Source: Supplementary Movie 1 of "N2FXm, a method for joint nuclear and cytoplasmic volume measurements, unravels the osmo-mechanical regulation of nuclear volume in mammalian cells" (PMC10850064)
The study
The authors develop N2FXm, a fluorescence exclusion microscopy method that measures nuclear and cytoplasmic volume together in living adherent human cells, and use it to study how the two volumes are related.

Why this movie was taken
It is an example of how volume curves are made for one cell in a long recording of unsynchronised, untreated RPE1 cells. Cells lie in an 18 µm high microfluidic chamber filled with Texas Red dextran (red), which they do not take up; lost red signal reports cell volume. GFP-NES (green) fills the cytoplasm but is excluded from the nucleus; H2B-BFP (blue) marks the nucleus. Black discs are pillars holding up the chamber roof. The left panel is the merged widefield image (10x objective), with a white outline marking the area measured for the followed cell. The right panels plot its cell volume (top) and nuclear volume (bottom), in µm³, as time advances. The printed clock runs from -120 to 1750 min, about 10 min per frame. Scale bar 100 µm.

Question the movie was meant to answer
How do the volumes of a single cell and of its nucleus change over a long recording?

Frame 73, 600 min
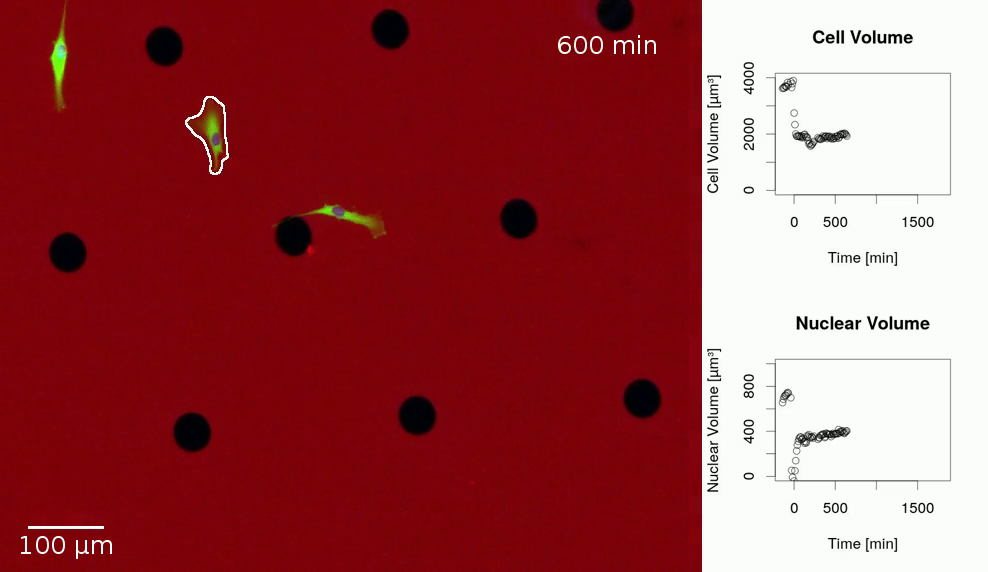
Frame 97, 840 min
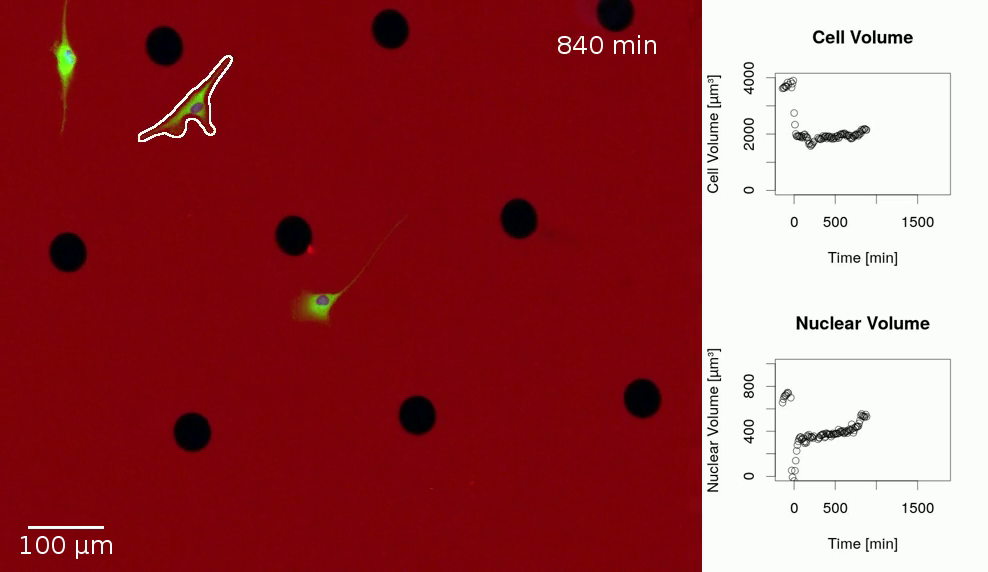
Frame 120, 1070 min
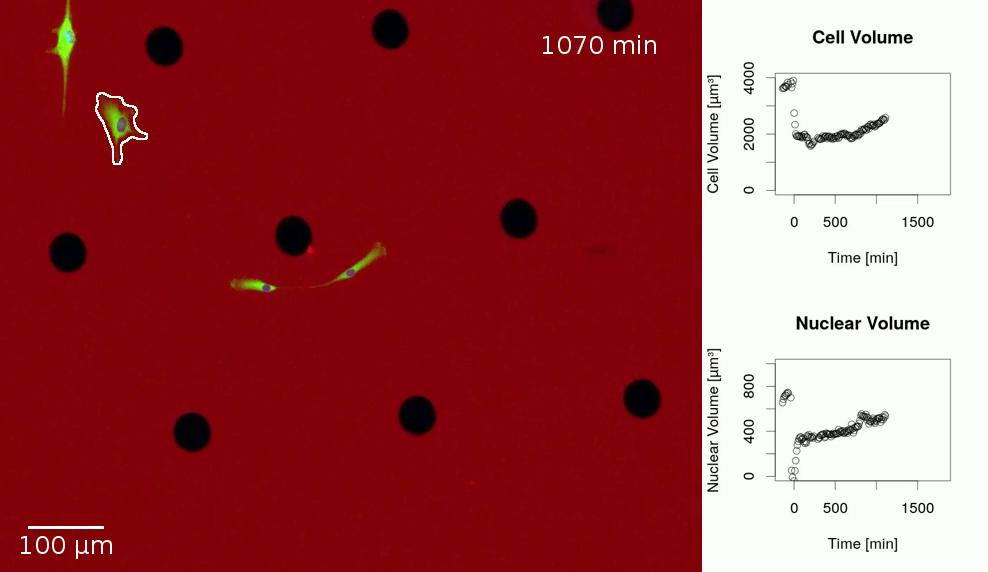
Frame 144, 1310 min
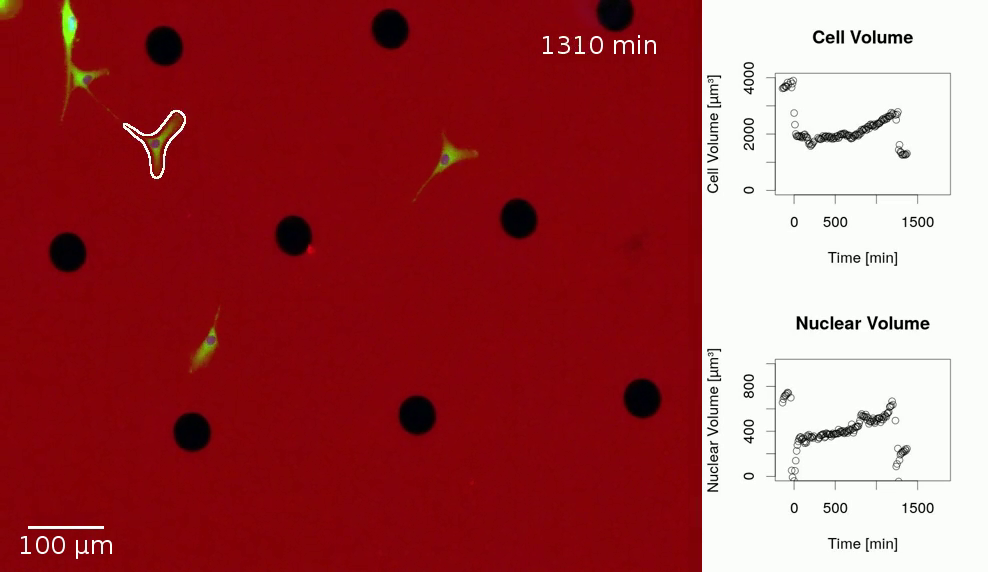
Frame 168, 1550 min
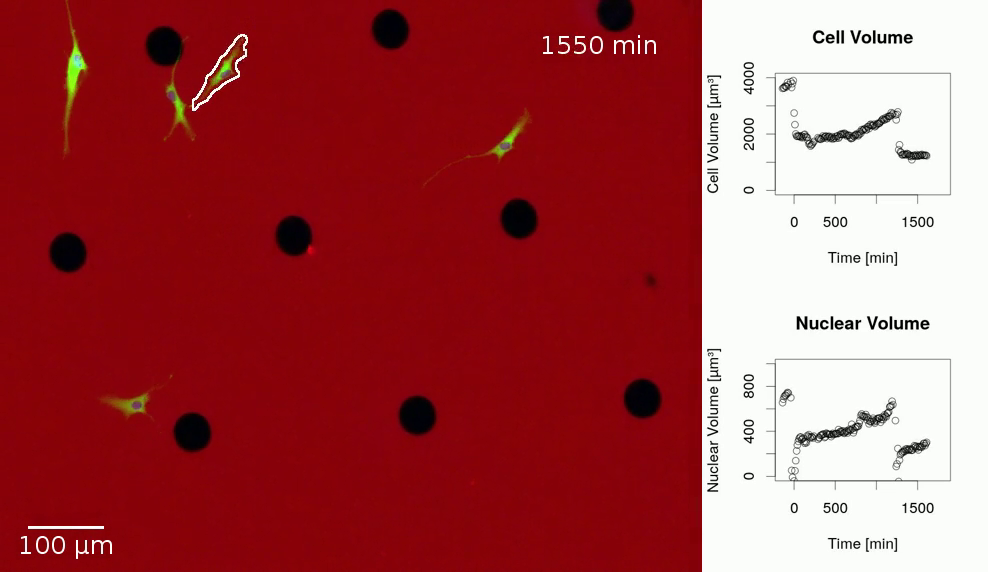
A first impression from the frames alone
A newborn daughter retraces its mother's path to the arm site she abandoned. Seen: the sister forks near 660-680 min, leaves one arm anchored and crawls away, drawing it into a fibre. After she divides near 1000 min, one daughter spreads along the remaining fibre, then continues in nearly the same direction. By 1160-1210 min it reaches and passes the site of the original arm tip, although the outer part of the fibre had already let go during rounding. Inference: a track beyond the visible fibre, such as deposited matrix, adhesion remnants or membrane tethers too thin to resolve, may guide the daughter. Retraction fibres guide respreading in other cells (PMC7614879), but hours-long retracing beyond the retained fibre would be a longer spatial memory. Simple persistent migration is the main alternative.

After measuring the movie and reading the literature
A newborn cell follows its mother's abandoned tail
In one of three divisions in this movie, one daughter crawled along the line of its mother's long anchored tail and past the old anchor point, although the outer half of the tail had already pulled back; starting on the remaining stump and then simply crawling on would explain it, and guidance by an invisible trail was not shown.

This is one event: one daughter of six, in one division of three. The test that would show guidance, labelling or cutting the supposed track, cannot be run on this movie, and the tests that could be run do not favour guidance.

The followed cell's sister left an arm anchored and crawled away, drawing it into a long fibre whose tip stayed put from frame 86 to 110. Its outer part hardly moved and was kinked; I infer that it adhered to the substrate. At rounding the tip let go and recoiled, vacating about 76 µm, with no GFP left there above background. A daughter spread into the stump, bent there, reached the old anchor at frame 128, and her nucleus passed 3.6 µm from it at frame 132. So the first reader's arm site and early detachment are right. The title is not: the mother's nucleus never came within 50 µm of the anchor, and the two body paths only cross. The daughter followed the fibre line.

Did a hidden track lead her? Straight extrapolation of her early motion misses the anchor by 21-27 µm, and few segments from other cells stay as near the whole line (3.5-5.4% from frame 117). But scaled to her travel, 11% from the start and 38% from frame 125 pass within 8 px of the anchor. Four cells supply those overlapping segments, and the event was chosen afterwards. Her front also strayed up to 13 px, and she ran on beyond the anchor unchanged. Two older maternal tails, withdrawn in interphase, were not revisited (0 of 2). The stump plus persistence suffices.

The stump's role fits the wider pattern. Daughters later reached 8 of 10 arm tips present shortly before rounding, and overlap with the mother's outline beat the rotated average in three of three divisions. The second test is weak in division 1, where a 225 degree rotation does as well, and alignment of the division axis adds to both. Respreading along retraction fibres into the maternal footprint is published (PMC7614879), as are footprints that steer later migration, mildly in RPE1 (PMC8257581).

The source paper uses the movie for volume curves. Figures 1-4 show no paths; Fig. 2b shows a similar process at rounding without comment. What is left as new is a single example of a daughter running along and past a vacated maternal tail, with cause untested.

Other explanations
(1) Persistence and chance turning with no role for the stump, about 20%. For: the anchor lies only 13 deg off her first heading; the scaled null above. Against: straight extrapolation of her first 40-80 min misses by 16-21 px, and her first protrusion is on the stump. 
(2) Matrix, adhesion remnant or thin tether beyond the stump guides her, about 10%. For: outer fibre stationary and kinked, so probably adherent; she stays nearer the whole line than most segments: 3.5-5.4% as close from f117; from f121 24% unscaled and 8% scaled, from f125 30% and 5%. Against: no GFP left above background; 11-38% of scaled segments reach the anchor anyway; her front strays 13 px off the line; 0 of 2 older withdrawn tails were revisited; no change on passing the anchor; the chamber is already fibronectin-coated. The pattern was picked afterwards. 
(3) Artefact, about 5%. No drift or repeated frames. Steps at 129-131 are large for her (12.9, 10.1 px), also 7.4 for her sister, but 2.8 for the followed cell, so a time gap is unproven; position is unaffected.

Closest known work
Nearest: PMC7614879 (opened): daughters respread along retraction fibres and re-occupy the mother's footprint, measured by Jaccard index in MCF10A. Same: starting on a maternal fibre. Different: here a long migratory tail whose outer 76 µm had let go, followed and overshot. Left as new: one unexplained example of that, nothing about mechanism. PMC8257581 (opened): cells leave long-lived fibronectin/laminin footprints that steer later paths; effect mild in RPE1; mostly division-blocked cells. PMC10431708 (opened): cancer cells follow membranous tracks made from fibroblast retraction fibres; the follower is a different cell type. PMC7619237 (opened): elongated cells keep protrusions through division. PMC7190671 (abstract only): exosome trails and pathfinding. PMC9106588, PMC10104879 (abstracts only): adhesion changes in mitosis. The 10 searches returned no paper tracking a daughter along a vacated maternal tail; this is a limited search.

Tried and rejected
Mother's nuclear path as the retraced track: rejected, paths cross once. Residual visible fibre beyond the stump: none. Straight extrapolation alone: misses by 16-21 px. Trajectory null without distance scaling: only 0.5-4% reach within 8 px, but this mostly reflects her speed, so the scaled 11-38% is used. My earlier version of this null also included her own later track; replaced. General return to abandoned tails: against, 0 of 2 older tails. Anchor as destination: rejected, she passes it without turning. Drift and repeats: excluded.

